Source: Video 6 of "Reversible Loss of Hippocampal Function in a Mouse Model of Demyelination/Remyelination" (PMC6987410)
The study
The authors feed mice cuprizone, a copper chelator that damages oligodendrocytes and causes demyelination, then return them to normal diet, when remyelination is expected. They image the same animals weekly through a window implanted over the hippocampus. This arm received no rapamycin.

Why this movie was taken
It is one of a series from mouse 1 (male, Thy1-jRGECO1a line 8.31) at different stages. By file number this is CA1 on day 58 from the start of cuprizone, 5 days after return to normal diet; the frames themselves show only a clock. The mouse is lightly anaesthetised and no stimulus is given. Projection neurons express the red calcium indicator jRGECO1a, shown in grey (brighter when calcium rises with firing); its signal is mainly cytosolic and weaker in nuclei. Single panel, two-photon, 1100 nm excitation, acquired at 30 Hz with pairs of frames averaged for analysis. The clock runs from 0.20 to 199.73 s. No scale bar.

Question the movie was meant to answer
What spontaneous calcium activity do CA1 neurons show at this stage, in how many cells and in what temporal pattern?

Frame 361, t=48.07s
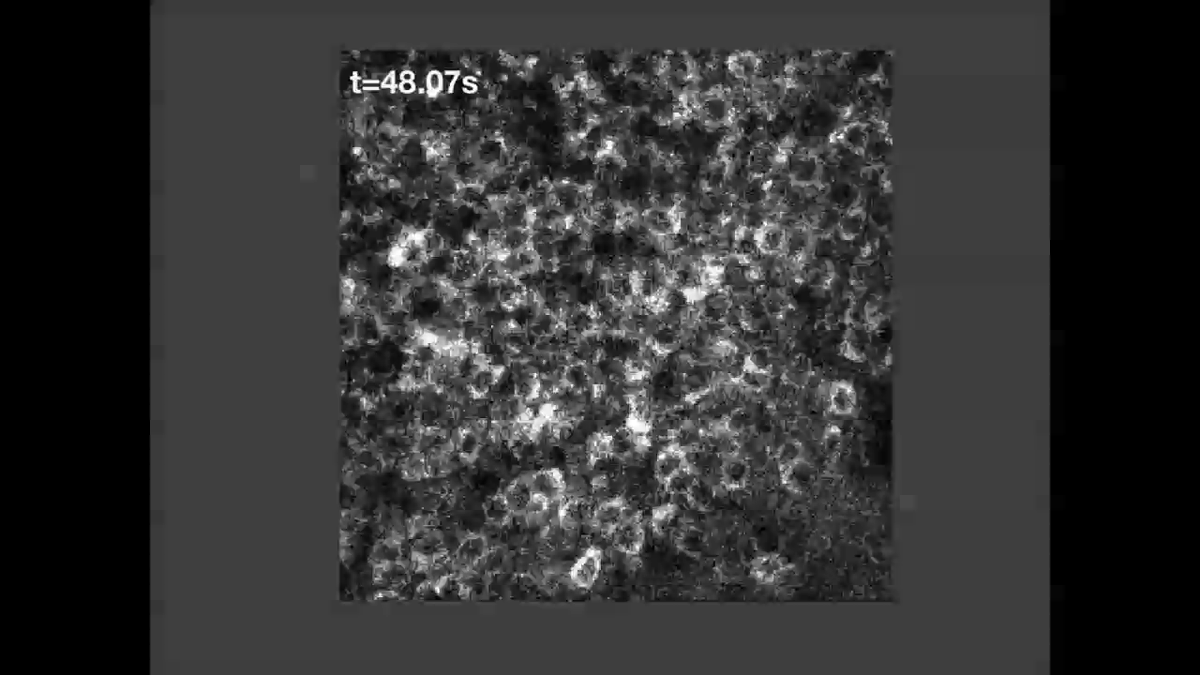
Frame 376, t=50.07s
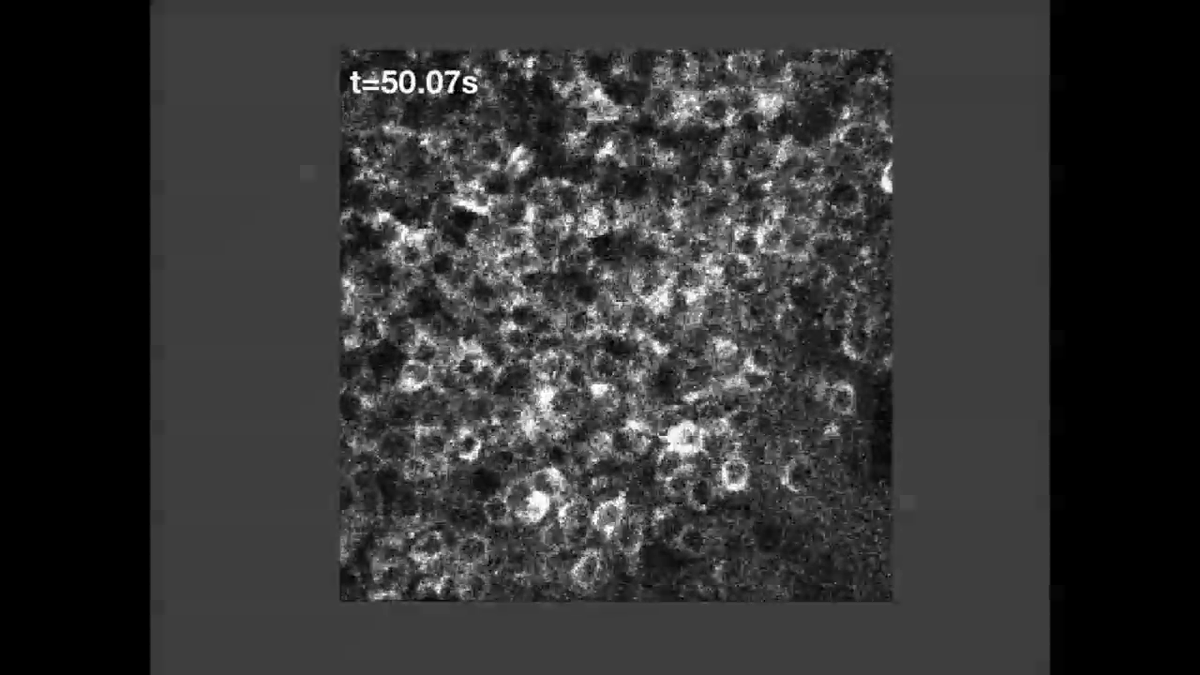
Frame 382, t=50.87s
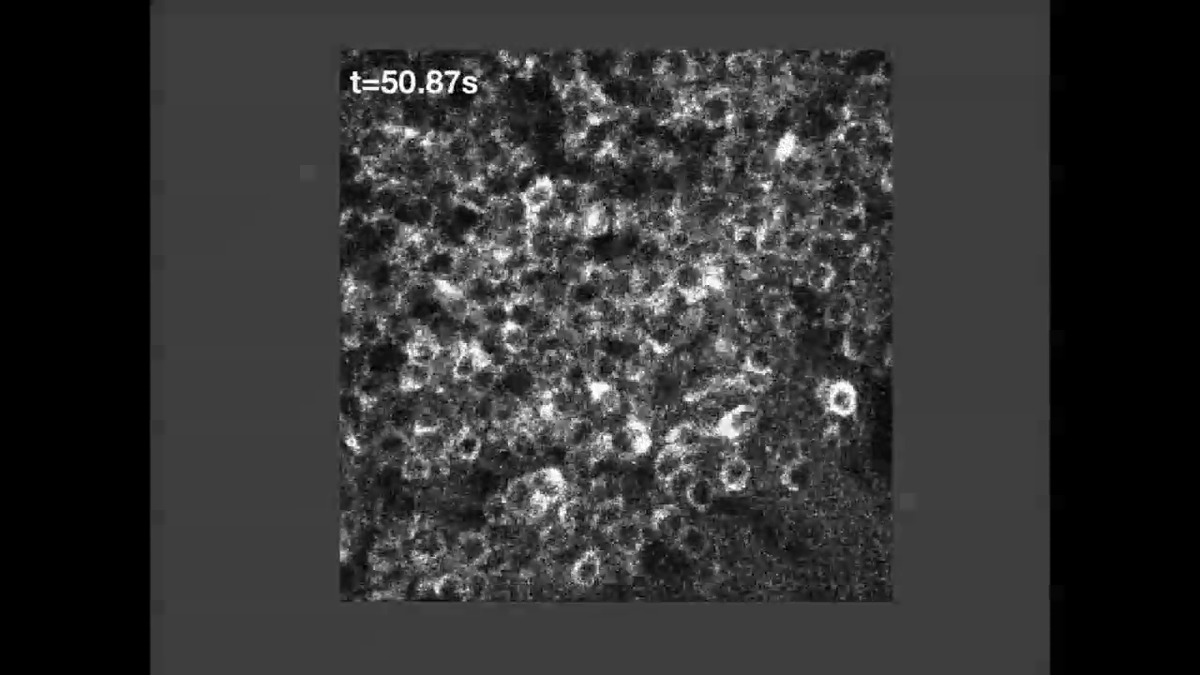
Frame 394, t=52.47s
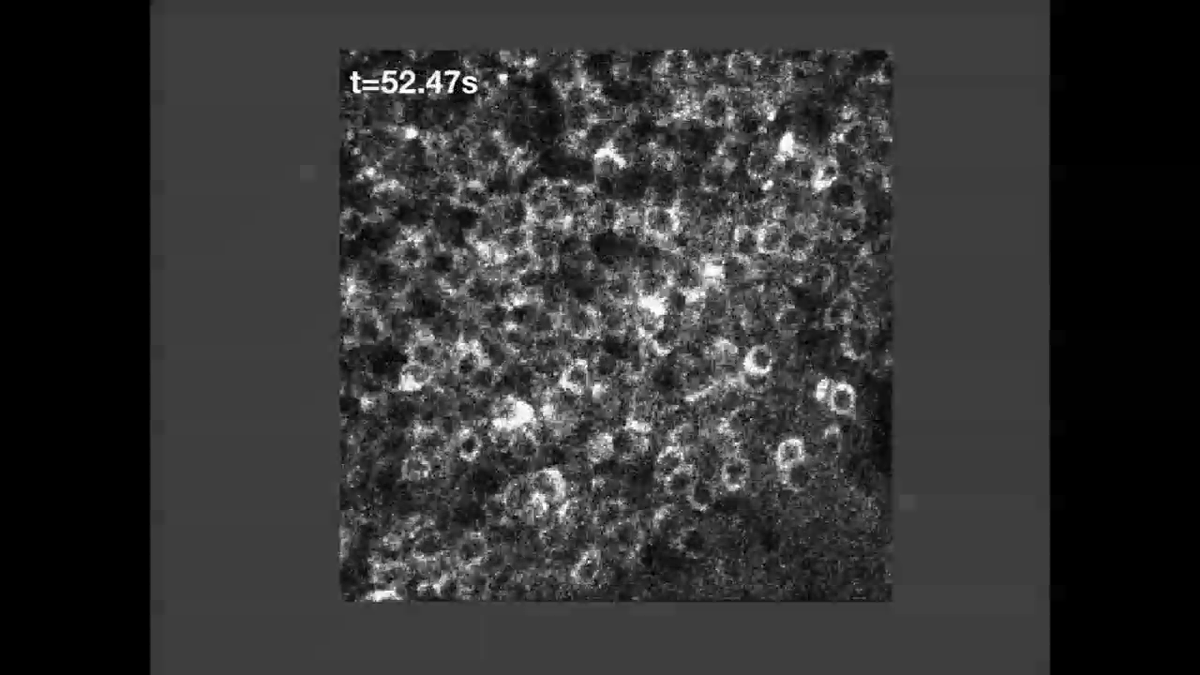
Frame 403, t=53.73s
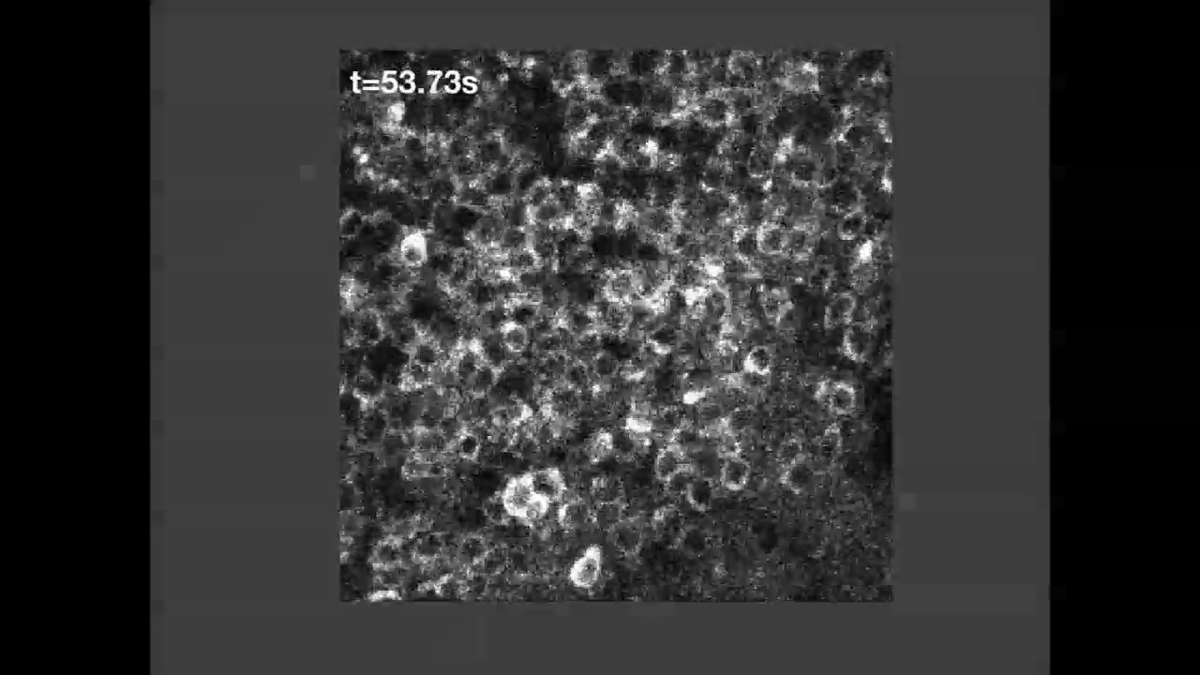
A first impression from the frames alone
Seven-second spell in which twice as many neurons fire without becoming synchronous. Between about 47.3 and 54.5 s the frames show about eleven active cells at a time against a median of five, with staggered peaks and fast turnover, and an end within about a second. Inference: a layer-wide excitability state switches on and off while the selection of cells remains local and competitive. Lighter anaesthesia, an entorhinal up state, neuromodulator release or a dip in inhibition could each do this. It occurs once in 200 s, and the background gives no cause.

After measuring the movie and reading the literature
Brief surge of scattered firing in hippocampus
In one recording from a lightly anaesthetised mouse, about twice as many CA1 neurons as usual were active at any moment for roughly seven seconds, without the usual pauses, and the activity then fell back within about a second.

In one of six CA1 movies, for about seven of 200 seconds, roughly twice the usual number of neurons were active at each moment. The count climbed within about a second from 46.6 s, stayed high without the usual troughs, and fell within about a second after 54.2 s.

The rise does not depend on how cells are counted: 2.9-fold for bright spots without outlines, 2.6-fold for ring-shaped outlines, and 2.0-fold after the brightness change shared by all cells is removed. Of 495 outlines, 276 took part, all of which were also active at other times. Events kept their ordinary size and length, so the spell holds more events, not bigger ones.

Imaging faults do not account for it. The field did not move, dark pixels and the vessel kept their brightness, and image structure was preserved. A few per cent of general brightening, including a small rise in the cell-poor corner, is real and inflates the raw count.

Several measurements limit the claim. Pairwise correlation lay within its usual range, and the variance of the count inside the spell was slightly above its surrogates. The spell is therefore not a synchronous burst, but it is not proven to be more asynchronous than usual. Brief peaks near 115 and 139 s reach similar numbers, so duration is what stands out. Every movie has windows above independent chance, and Video 3 shows a similar proportional rise that is pulsed and on a lower base. No other movie has a run as long (7.6 s against 2.0 to 4.4 s).

The likeliest reading is a brief activated bout under light anaesthesia, akin to the 5-20 s microarousals described in rat cortex. This is inference: no field potential, breathing or muscle signal was recorded, and an unnoticed stimulus is possible. Which input, if any, drove it is untested.

The idea that cell selection stays local and competitive fails. Recruitment was broad across the field and across activity levels, and close neighbours were still co-active above chance.

The paper reports session averages; the text read, Figures 2 and 3 and Supplementary Figures 3 and 4 show no population spell. What remains is a cell-level view in mouse CA1 of a familiar kind of event, seen once.

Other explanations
Neuromodulator release, entorhinal up state or reduced inhibition as trigger: all compatible, none testable here; they are mechanisms within the best explanation.
Unreported disturbance (sound, touch, anaesthetic or airflow change): fits one short event. Against: no movement and isoflurane is described as lowered before recording. Neither excludes it. About 20%.
Ordinary variation of a fluctuating population, with nothing qualitatively different: every movie has windows above independent chance and correlation is within range. Against: the next-best window is 32 against 52, and no other run lasts as long. About 12%.
Neuropil or gain rise: part of the raw 2.6x. A 7% scaling of bright pixels and a small rise in the cell-poor corner exist, but 2.0x remains after removing the common signal, dark pixels do not rise, and bright individual somata are visible. As the whole cause, under 5%.
Focus shift: image structure and event size preserved. Under 3%.
Epileptiform discharge: would predict synchronous bursts; the spell lacks them. Seizures occur in cuprizone mice (abstract only). About 3%.

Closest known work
Nearest, opened in passages: PMC11484927, microarousals as anaesthesia fades in rats, desynchronised pattern lasting 5-20 s. Same: duration, light anaesthesia. Differs: cortical LFP, no CA1 cell imaging. Left as new: only a cell-level view in mouse CA1, n = 1 event.
PMC9732829 (passages): rat cortical LFP switches between discrete states at fixed 1% isoflurane without stimuli. Differs: cortex, LFP.
PMC3728022 (passages): hippocampal LFP alternates between activated and slow-wave states in urethane mice. Differs: minutes, urethane.
PMC8016109 (passages): CA1 two-photon and unit recording under isoflurane, reduced and decorrelated activity. Differs: deeper anaesthesia (2-2.5%), no seconds-long spell in the passages read.
PMC11299216 (passages): CA1 and DG units under 1.4% isoflurane; no such spell in the passages read.
PMC6476345 (passages): alternating sub-states within synchronised states, with discussion of hippocampal LOW and small-irregular activity.
PMC8964694 (listed in a check, not opened): CA1 imaging data under isoflurane, suitable for a search for repeats.

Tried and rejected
Drift, focus, gain, compression steps and independent chance were each tested and do not explain the spell. My earlier wording that the spell is the least fluctuating period was narrowed: coefficient of variation falls with a higher count, pairwise correlation is in its normal range, and within-spell variance exceeds its surrogates (the window includes the rise). Preferential recruitment of quiet cells (4.5x vs 1.4x) shrank to 2.5x vs 1.7x on held-out quartiles, largely regression to the mean. The first ROI set included picks in the cell-poor corner; a brightness filter was added later. A batch run returned no output and was repeated by movie. Only every third frame was available (0.4 s), so faster synchrony, such as theta or ripples, is untested.

